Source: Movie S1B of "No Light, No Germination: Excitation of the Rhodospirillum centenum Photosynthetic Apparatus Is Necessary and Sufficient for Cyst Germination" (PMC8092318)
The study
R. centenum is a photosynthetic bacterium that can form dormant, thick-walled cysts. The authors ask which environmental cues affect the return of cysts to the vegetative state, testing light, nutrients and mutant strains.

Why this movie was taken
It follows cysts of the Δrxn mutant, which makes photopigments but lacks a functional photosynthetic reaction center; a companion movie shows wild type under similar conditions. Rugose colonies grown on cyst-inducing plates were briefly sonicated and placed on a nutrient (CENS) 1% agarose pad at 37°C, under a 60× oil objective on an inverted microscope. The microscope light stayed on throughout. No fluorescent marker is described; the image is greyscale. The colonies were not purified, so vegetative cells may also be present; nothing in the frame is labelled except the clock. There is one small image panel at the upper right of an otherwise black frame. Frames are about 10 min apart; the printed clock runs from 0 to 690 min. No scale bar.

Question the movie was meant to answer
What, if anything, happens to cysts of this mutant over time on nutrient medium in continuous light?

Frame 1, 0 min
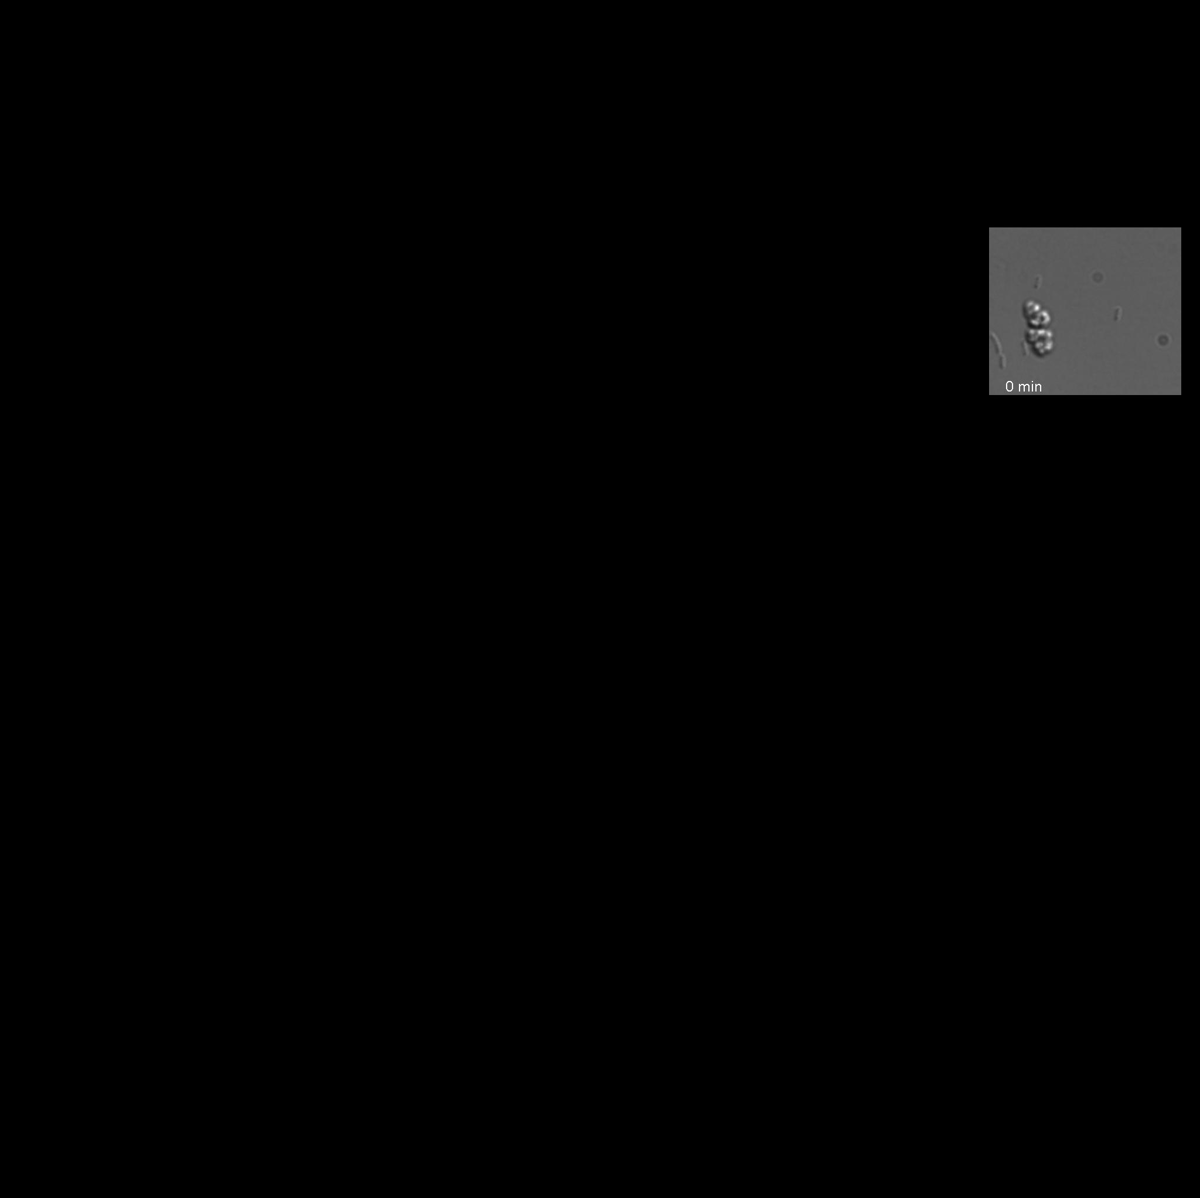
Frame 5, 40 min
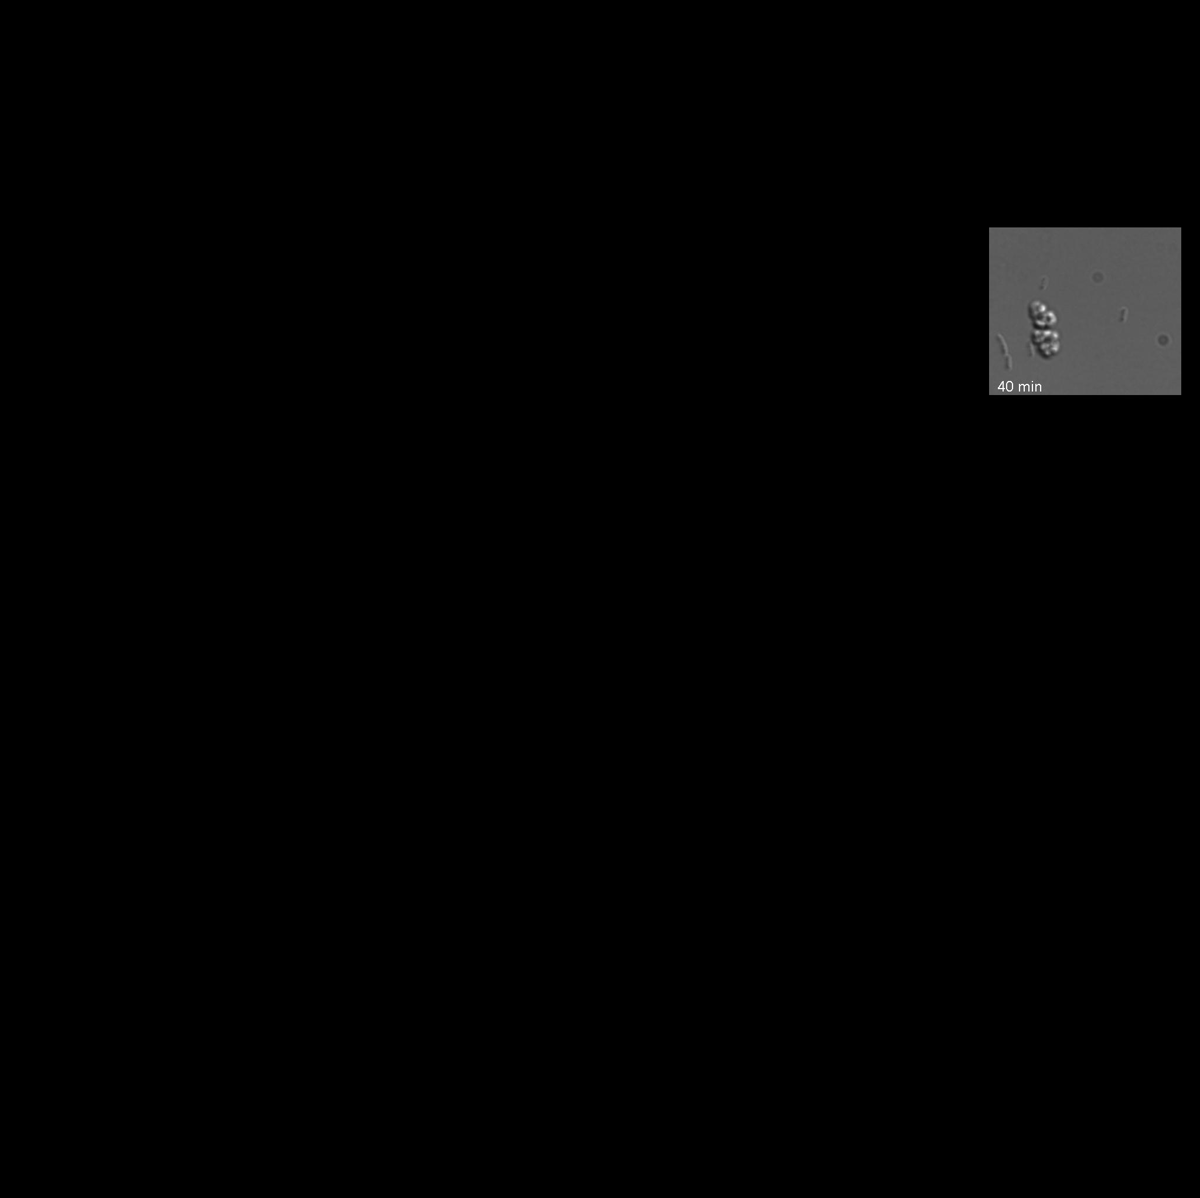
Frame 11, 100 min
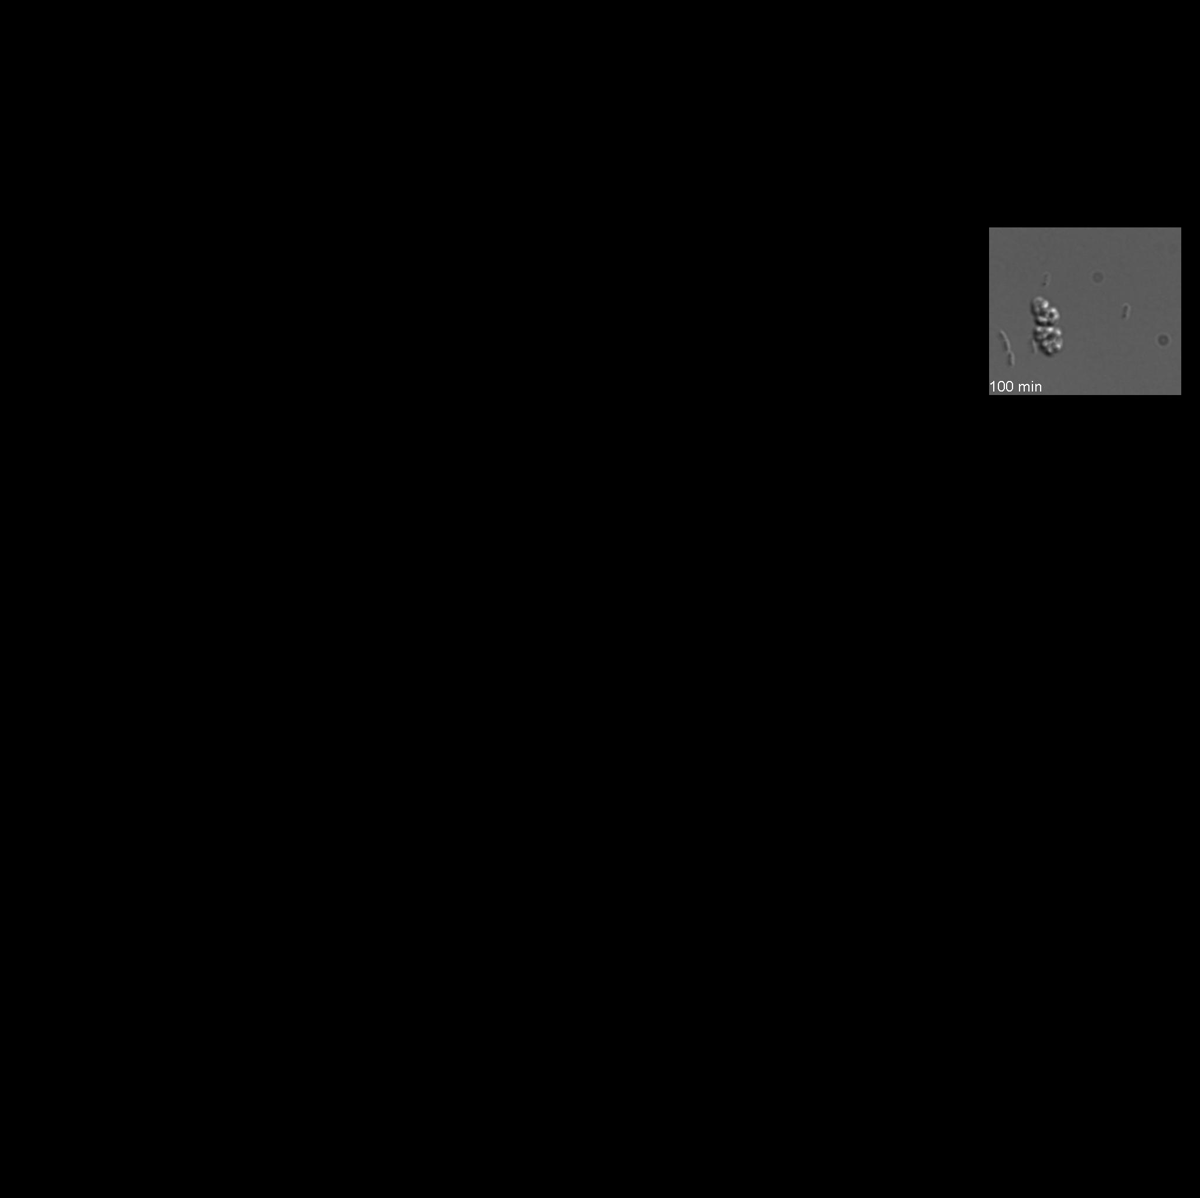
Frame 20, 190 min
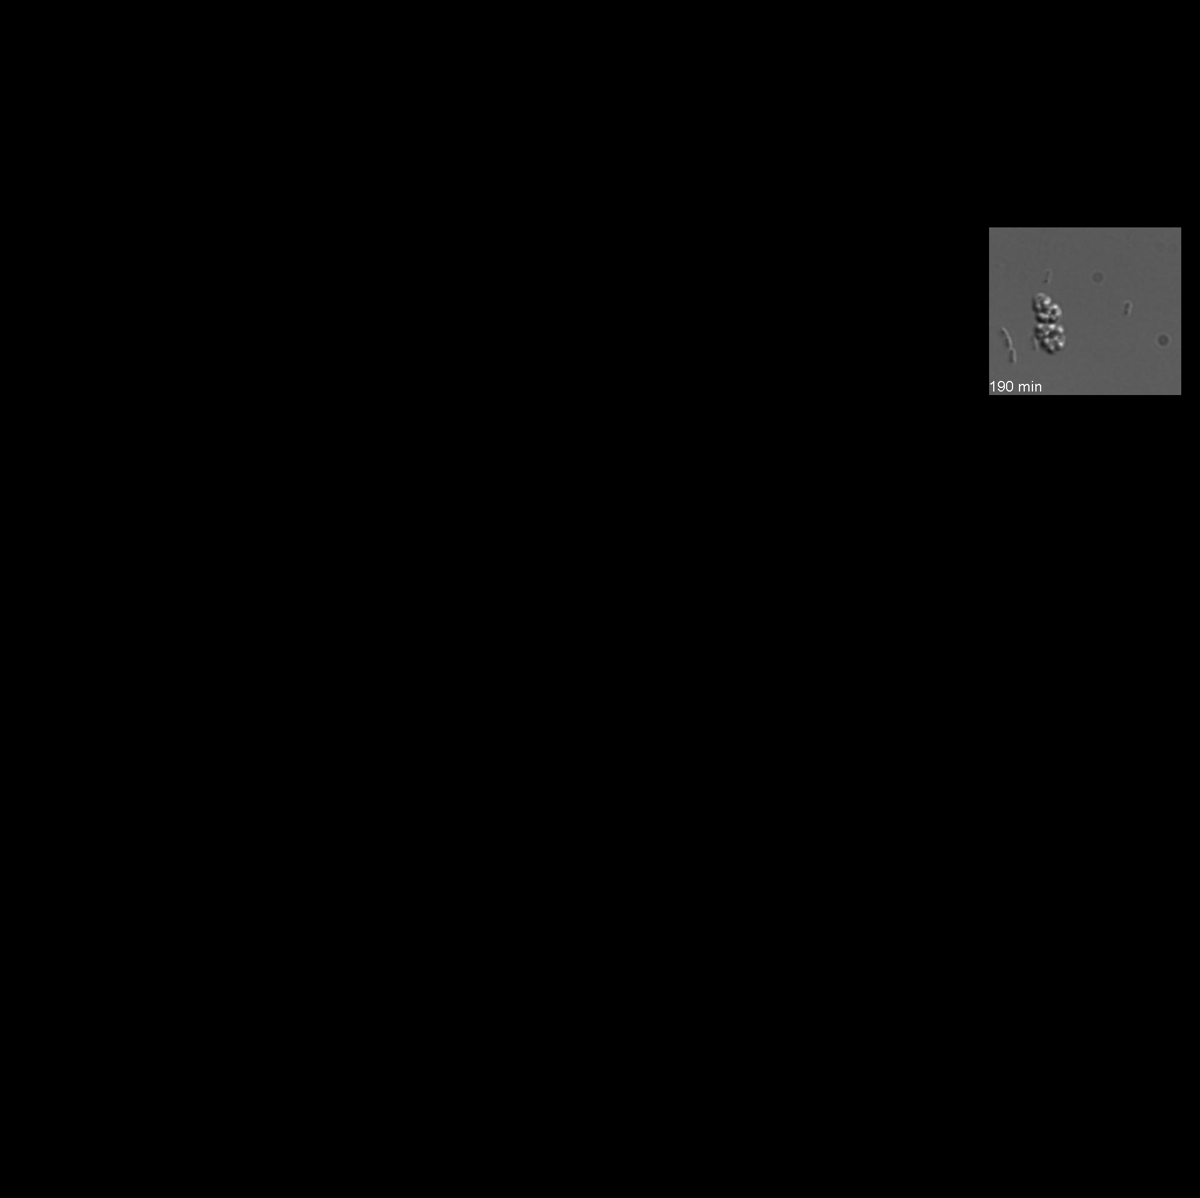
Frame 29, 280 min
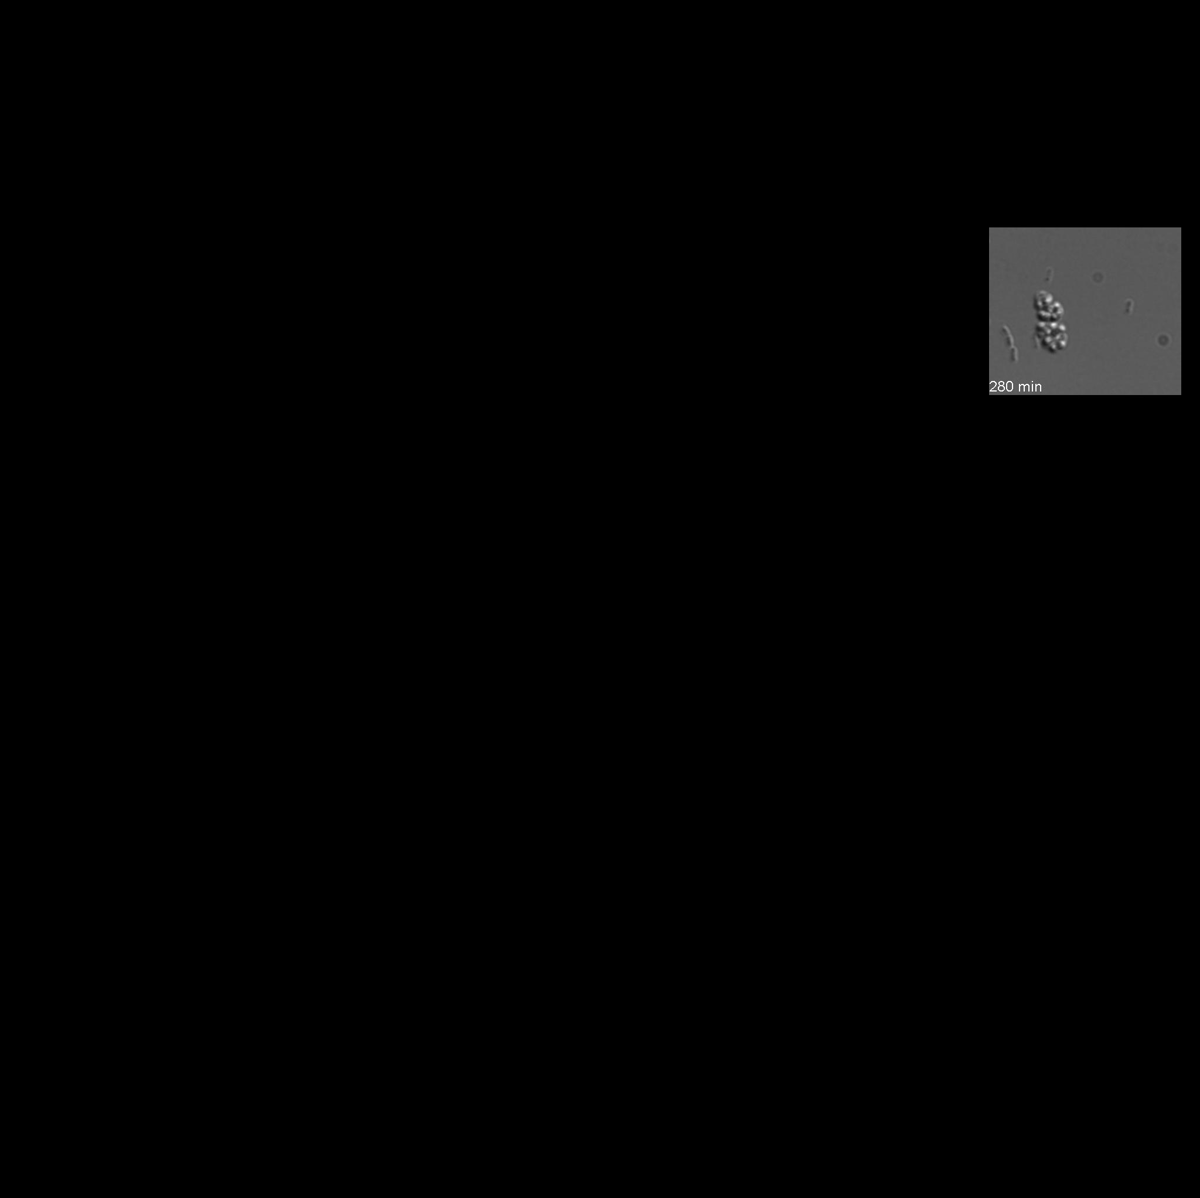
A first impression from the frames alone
Δrxn cysts complete a large swelling but never open, so swelling and escape come apart. In the frames both clusters enlarge steadily (about 38% in combined area by the earlier measurement) while the free rods keep their length and spacing. No cell elongates or leaves by 690 min. Wild-type cysts are known to swell slightly, shift within the coat and then emerge at about 5.5-6 h. Inference: the mutant may carry out hydration or coat loosening but lack the energy for rupture and elongation, which would make reaction-center electron transfer a checkpoint after swelling. Death with passive hydration, low oxygen or light damage would look the same.

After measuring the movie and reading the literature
Mutant cysts swell but no cell comes out
In one filmed field, two clusters of dormant cysts from a bacterium that cannot photosynthesise swelled over eleven hours about as much as normal cysts do before opening, yet no cell came out; why they swelled is untested.

No killed, dark or viability control was filmed, so the cause of the swelling cannot be tested here. What can be tested is whether it is real.

It is. R. centenum cysts are packets of dormant cells in a thick coat. Wild-type packets on nutrient agar swell slightly, then release pairs of cells after about six hours (PMC7117780). In the reaction-centre mutant, 2 of 2 clusters in the single field enlarge: the combined outline gains 31-38% by 680 min and 20 of 21 distances between internal features grow, median 23%. The same tracking shows no expansion of free rods or of the spacing between them, and artificial blur changes the outline little. No cell escapes.

The one wild-type clump also expands: median distances rise 3% by three hours and 12% by six, with all 28 faster in the second three hours, and cells leave at 375-390 min. The mutant reaches 11% and 18%, or 14% at six hours counting only distances across clusters. Amplitudes are thus comparable. The mutant landmarks lack the late speed-up (4 of 21 faster in the second three hours). Its outline, however, grows nearly steadily until about ten hours, so I do not claim a firm shape for the curve. The optics also differ between movies.

Two cautions concern the rods. They look 7-9% shorter with time, so 'keep their length' is not exact, and this speaks against a general osmotic swelling. And wild-type rods fail to grow although wild-type cysts open, so still rods say nothing on whether the mutant slide could support growth.

The supported statement is narrow: in this field, swelling is not sufficient for escape. Slow hydration or loosening of the coat is the likeliest cause (about 55%), in live or dead cysts. Endospores offer a precedent, expanding their core membrane 1.3- to 1.6-fold with little or no ATP synthesis (PMC6065386). Flattening and weak growth remain possible. A checkpoint set by reaction-centre activity after an active swelling step is allowed but unproven (about 15%).

The paper reports the failure to open and not the swelling; none of its seven figures or two tables plots cyst size. Searches found no such report. This is a new case of a known kind, useful mainly as a warning that cyst size may change without germination. Heat-killed and dark-kept cysts of both strains, imaged in depth, would settle whether it is passive.

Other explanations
1. Osmotic swelling of dead or dormant cysts after transfer from high-nitrogen plate and phosphate buffer. For: no escape; landmarks slow down. Against: about 10 h is slow for osmosis, and the rods look slightly shorter, not larger. Swelling of coat polymer alone escapes the second objection. Not excluded; part of the 55%.
2. Flattening of a soft clump under the pad without volume gain. For: uneven expansion, projections only. Against: both clusters gain about 35%, and the wild-type clump spread only x1.03 (median) in its first 3 h under a similar pad. About 15%; needs focal stacks.
3. Weak growth in the coat in live, energy-poor cysts (possibly low oxygen in the sealed slide). For: internal relief keeps changing. Against: no late speed-up of landmarks, no division resolved. About 20%.
4. Light, sonication or preparation damage in this one field. Free rods cannot decide: wild-type rods do not grow either over 600 min (median length 13.7 and 13.7 px) while wild-type cysts open. May coexist with 1; about 10% as sole account of failure to open.
5. Focus, contrast or zoom. A small early part only; rejected as main cause.

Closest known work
Nearest: PMC7117780 (passages opened). Same species, pad and microscope: wild-type clusters show 'a slight swelling' likened to water uptake by Bacillus spores, then emergence at 5.5-6 h. Differs: wild type only, not measured in the text, followed by escape. 
PMC8092318 (source, opened): same movie, failure to open reported, swelling not. 
PMC6065386 (passages opened): Bacillus/Clostridium-type endospores; core membrane area expands 1.3- to 1.6-fold with little or no ATP synthesis, and water uptake is most likely passive. Same idea: swelling without an energy supply. Differs: endospores, cortex hydrolysis, a triggered germination, not a cyst stalled for hours. 
Left as new: a measured swelling in one field of reaction-centre-mutant cysts that do not open. Searches found no such report, within openly licensed titles and abstracts only.

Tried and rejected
Landmark tracker updated every frame stuck to whole pixels; replaced by spaced updates and peak following. Chained affine fit (+47 to +55% on clusters) gave +20-23% on rods and was discarded. Wild-type outline (+34% by 360 min) is inflated by halo and saturation (924 to 4496 saturated pixels), so only landmarks are compared. First wild-type registration failed in software, redone on free rods, whose mutual distances held at 0.9997. My first wording, 'swells at least as much as wild type' with a clearly 'front-loaded' course, was narrowed: across-cluster medians are similar (1.14 vs 1.12 at 360 min) and the outline grows nearly steadily.

